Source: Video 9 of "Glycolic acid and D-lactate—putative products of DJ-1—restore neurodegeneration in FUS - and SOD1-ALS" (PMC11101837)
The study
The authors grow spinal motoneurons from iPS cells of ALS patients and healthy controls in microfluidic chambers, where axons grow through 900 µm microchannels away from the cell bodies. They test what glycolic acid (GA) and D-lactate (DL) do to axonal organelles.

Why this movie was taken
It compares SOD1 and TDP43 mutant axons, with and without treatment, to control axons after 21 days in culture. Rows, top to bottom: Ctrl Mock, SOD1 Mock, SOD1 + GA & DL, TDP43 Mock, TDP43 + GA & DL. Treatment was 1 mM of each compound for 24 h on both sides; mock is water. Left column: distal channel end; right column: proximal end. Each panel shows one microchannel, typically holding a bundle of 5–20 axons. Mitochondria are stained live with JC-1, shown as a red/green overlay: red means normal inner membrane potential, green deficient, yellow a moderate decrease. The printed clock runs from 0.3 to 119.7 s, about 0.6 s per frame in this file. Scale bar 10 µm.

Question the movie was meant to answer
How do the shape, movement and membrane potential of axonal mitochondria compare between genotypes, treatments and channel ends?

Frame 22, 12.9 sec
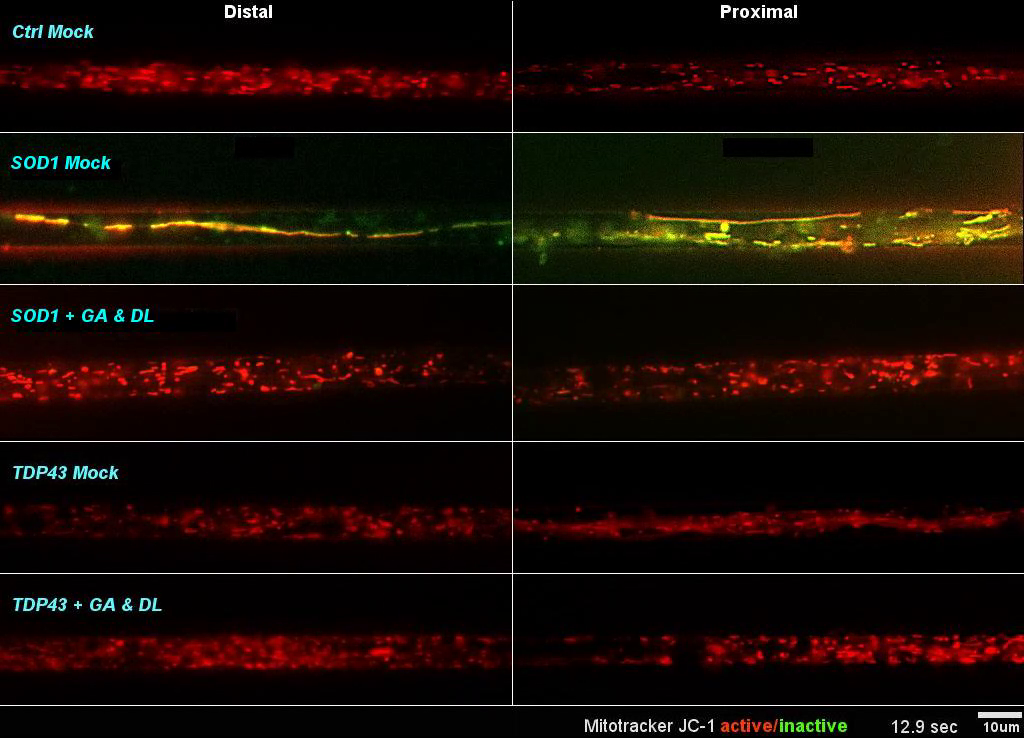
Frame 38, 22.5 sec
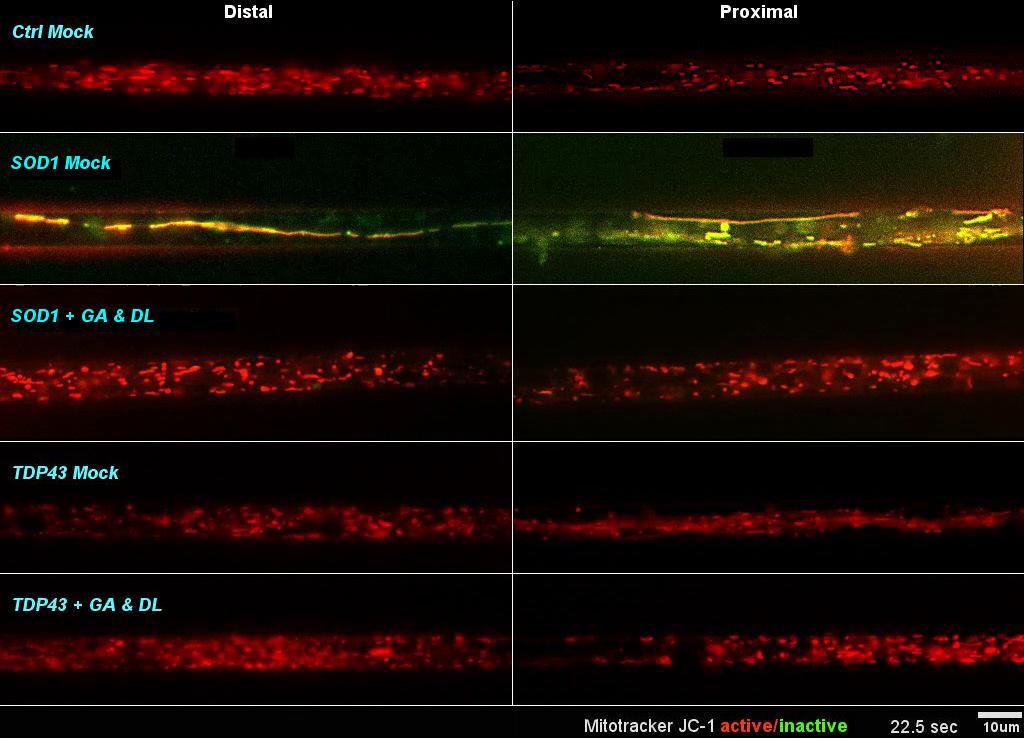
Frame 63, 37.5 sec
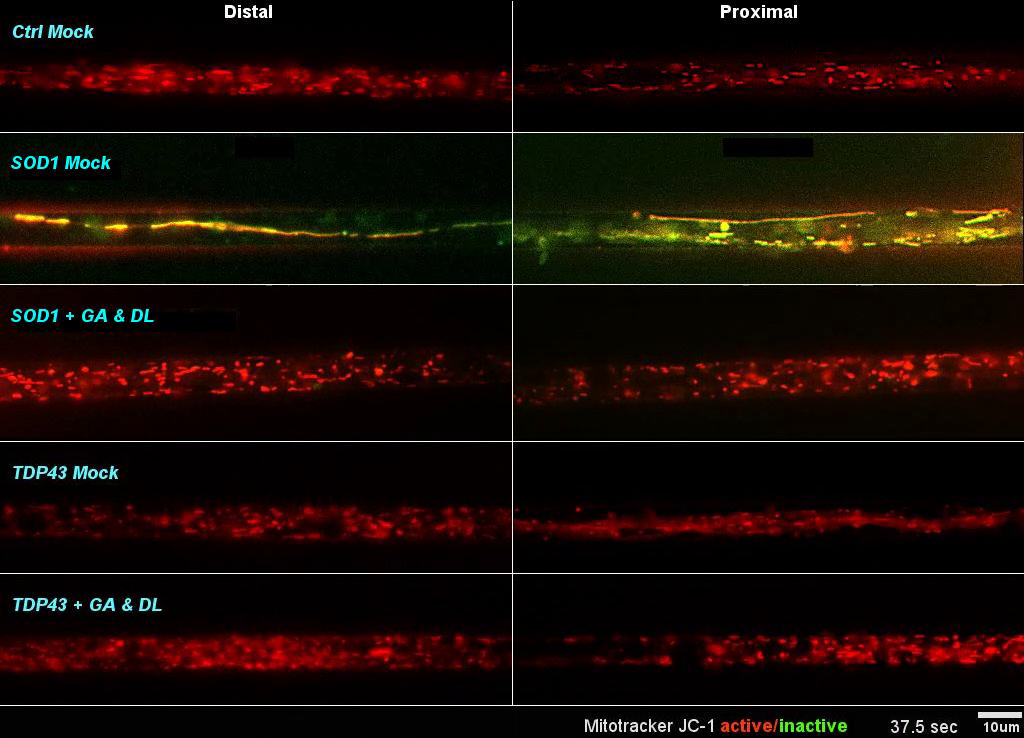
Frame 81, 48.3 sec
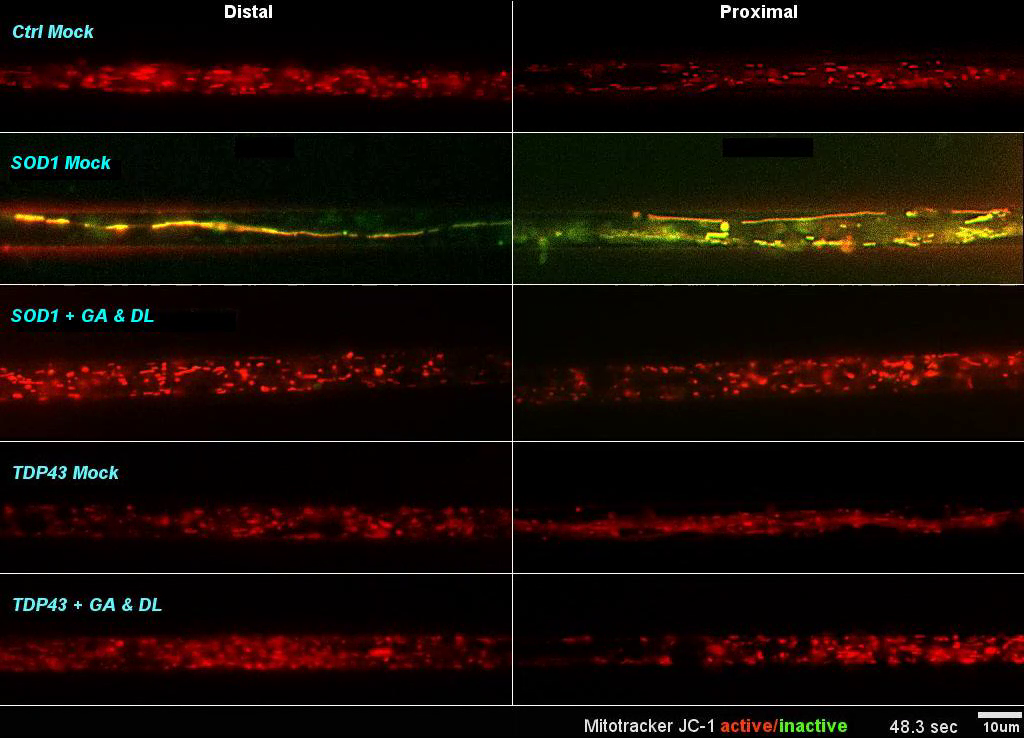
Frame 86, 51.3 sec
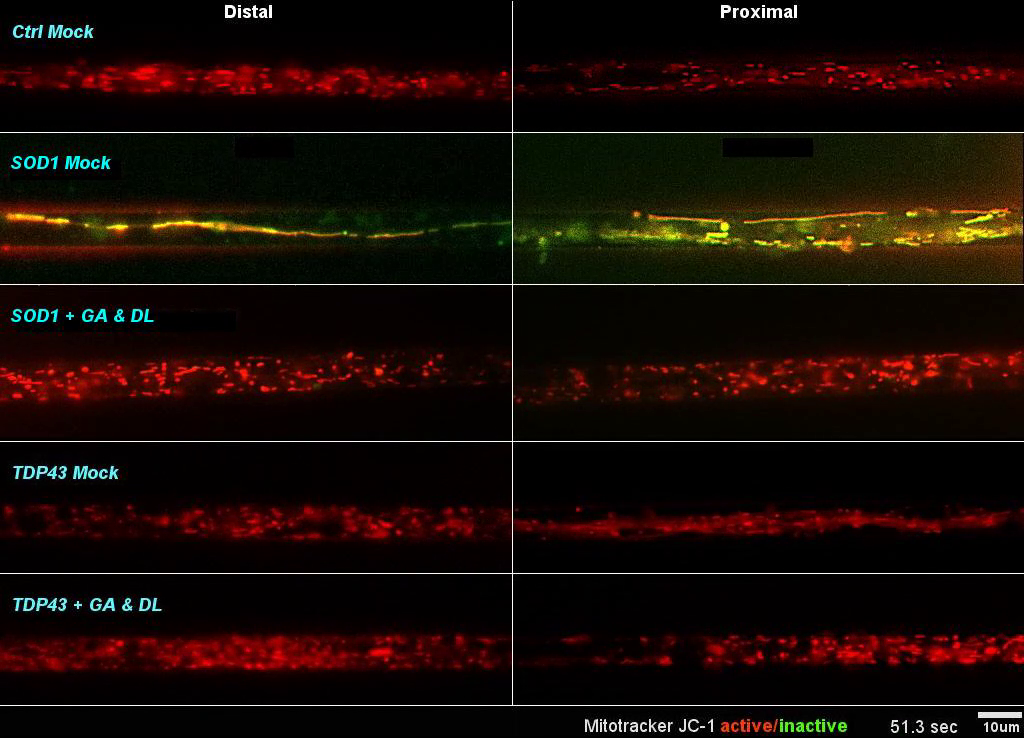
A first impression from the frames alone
Weakly polarised SOD1 mitochondria are carried while long, partly polarised ones are anchored. Seen: small monomer-rich bodies move along or past the anchored distal strand at about 12.9-37.5 s, 64-71 s and 96-111 s, the last over about 9 µm at roughly 0.6 µm/s. Proximally, a slender rod with mixed signal runs at up to about 1 µm/s. Known: damaged mitochondria are often expected to be arrested or sent back to the cell body. Inference: in these axons size or tethering, more than potential, may decide who moves, and low-potential mitochondria may even be exported outward. The bodies may instead look monomer-rich because they are too small or dim to hold visible aggregates, or may be other dye-containing vesicles.

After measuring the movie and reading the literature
Pale mitochondrion moves outward; no rule found
In one SOD1-ALS nerve-cell bundle a small body that looks weakly charged travels about 49 µm outward, but it is only one of five moving bodies that is paler than its neighbours, equally pale ones stay still and a very long one also slides, so neither charge nor length is shown to decide who moves.

The claim: in SOD1 Mock axons weakly polarised mitochondria are carried while long, better polarised ones are anchored, perhaps with outward export of the bad ones. Two needed tests, a mitochondrial marker with TMRM and a large sample pairing potential with tracks, cannot be run on these files.

The movement is real and longer than described. The three distal episodes lie on one outward path: a body about 1.4 µm wide covers 49 µm in 112 s. Its displayed red/green ratio is 0.66 against about 1.0-1.1 in the nearby strand; compression would hide such a difference, not create it. That it is one body throughout is inferred. Proximally a ~6 µm rod runs about 1 µm/s toward the soma.

The rule does not hold for the bodies counted. Of five movers, one is paler than its neighbours, one equals them, one is mixed and two are red. Of three small stationary distal bodies, two are as pale relative to the strand beside them. The long proximal strand called anchored breaks near frame 72, and its ~30 µm soma-side piece slides about 9 µm toward the soma at 0.14 µm/s, its leading end advancing before the break.

Measurements against my reading: the distal SOD1 panel is nearly static over 30 s (correlation 0.975, like FUS Mock 0.980 and CCCP 0.983; control 0.825), so long distal mitochondria in this field do mostly stay put. A weaker statement, that long ones move less or more slowly, stays open. And a rescue explanation, that small bodies merely look greener, found no support: length and ratio do not correlate in either panel.

In the paper's other JC-1 movies, three fully green distal rows show little transport, so strong loss of potential does not favour movement. SOD1 potential is lowered but far less so (Fig S1C), which fits continued transport. A lysosomal identity for the mover is possible; most Lysotracker puncta in the matching distal panel go the other way.

The paper reports elongation, lower potential and normal motility, but measures potential as one mean per image. The group's earlier study found 51% outward movement in SOD1 mutants, 50% in controls, and papers read call the link between potential and direction disputed. What remains new is one pale body's long outward run: an anecdote, with mechanism untested.

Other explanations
1. Size or tethering decides who moves (~0.2). For: the main distal strand and most long distal bodies stay put; distal panel nearly static; the smallest bodies make the longest distal runs. Against: ~6 µm rod at ~1 µm/s, ~30 µm strand piece slides, small bodies sit still. Narrow form (long ones move less or slower) remains open.
2. Small bodies only look monomer-rich because JC-1 aggregates are hard to see in them (~0.25, not exclusive). For: 2 of 3 small distal bodies are pale. Against: no length-R/G correlation (distal rho 0.15, p 0.70, n=9 including a few channel-wall detections; proximal rho -0.09, p 0.71, n=18), and 0 of 5 short static proximal bodies are below 0.8. I gave this too much weight at first.
3. The mover is an endolysosome or other vesicle (~0.15). For: punctate; Lysotracker puncta move in SOD1 Mock axons. Against: most go toward the soma; the body carries both JC-1 colours.
4. Selective outward export of low-potential mitochondria (~0.03). For: one 49 µm outward run. Against: the red body also goes outward; no release seen; anterograde share normal.
5. Compression, drift or repeated frames (<0.02): checks.

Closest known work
Nearest, opened in passages: PMC8997900 (Gunther 2022), same group, SOD1 D90A/R115G/A4V axons in microfluidic chambers: super-elongated, JC-1-low mitochondria; moving fraction 17.8% D90A vs 12.9% control; 51% vs 50% anterograde. Left as new: only that a single pale body makes a 49 µm outward run; they did not pair colour with tracks in the passages read. 
PMC7896009 (opened): lower potential linked to retrograde movement in some studies, described as controversial. 
PMC4865487 (opened): cites studies finding direction unrelated to potential; shows a moving mitochondrion splitting into a stationary and a moving one, as in the strand here. 
PMC2597466 (Verburg & Hollenbeck): not openable, known only through citations. 
PMC4705540 (abstract opening only): stationary and moving axonal mitochondria undergo fusion and fission. 
PMC5886184 (abstract opening only): mutant SOD1 inhibits anterograde mitochondrial transport in other models.

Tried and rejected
R/G across rows: rejected, other rows show almost no green and display scaling is unknown. Strand as only reference: rejected, its red is partly saturated; small static bodies added. 'Small bodies look greener' as a general rule: tested and not found; my earlier wording is withdrawn. Automatic inventory merges small distal bodies with the strand, picks up channel walls (R/G 3-9.6) and counts the sliding strand as static, so it is only a rough check. Automatic right-end readout of the strand failed; kymograph used. Two rod speeds above 1.2 µm/s are segmentation jumps; the net speed is used. Movers chosen by eye, not a statistical sample.

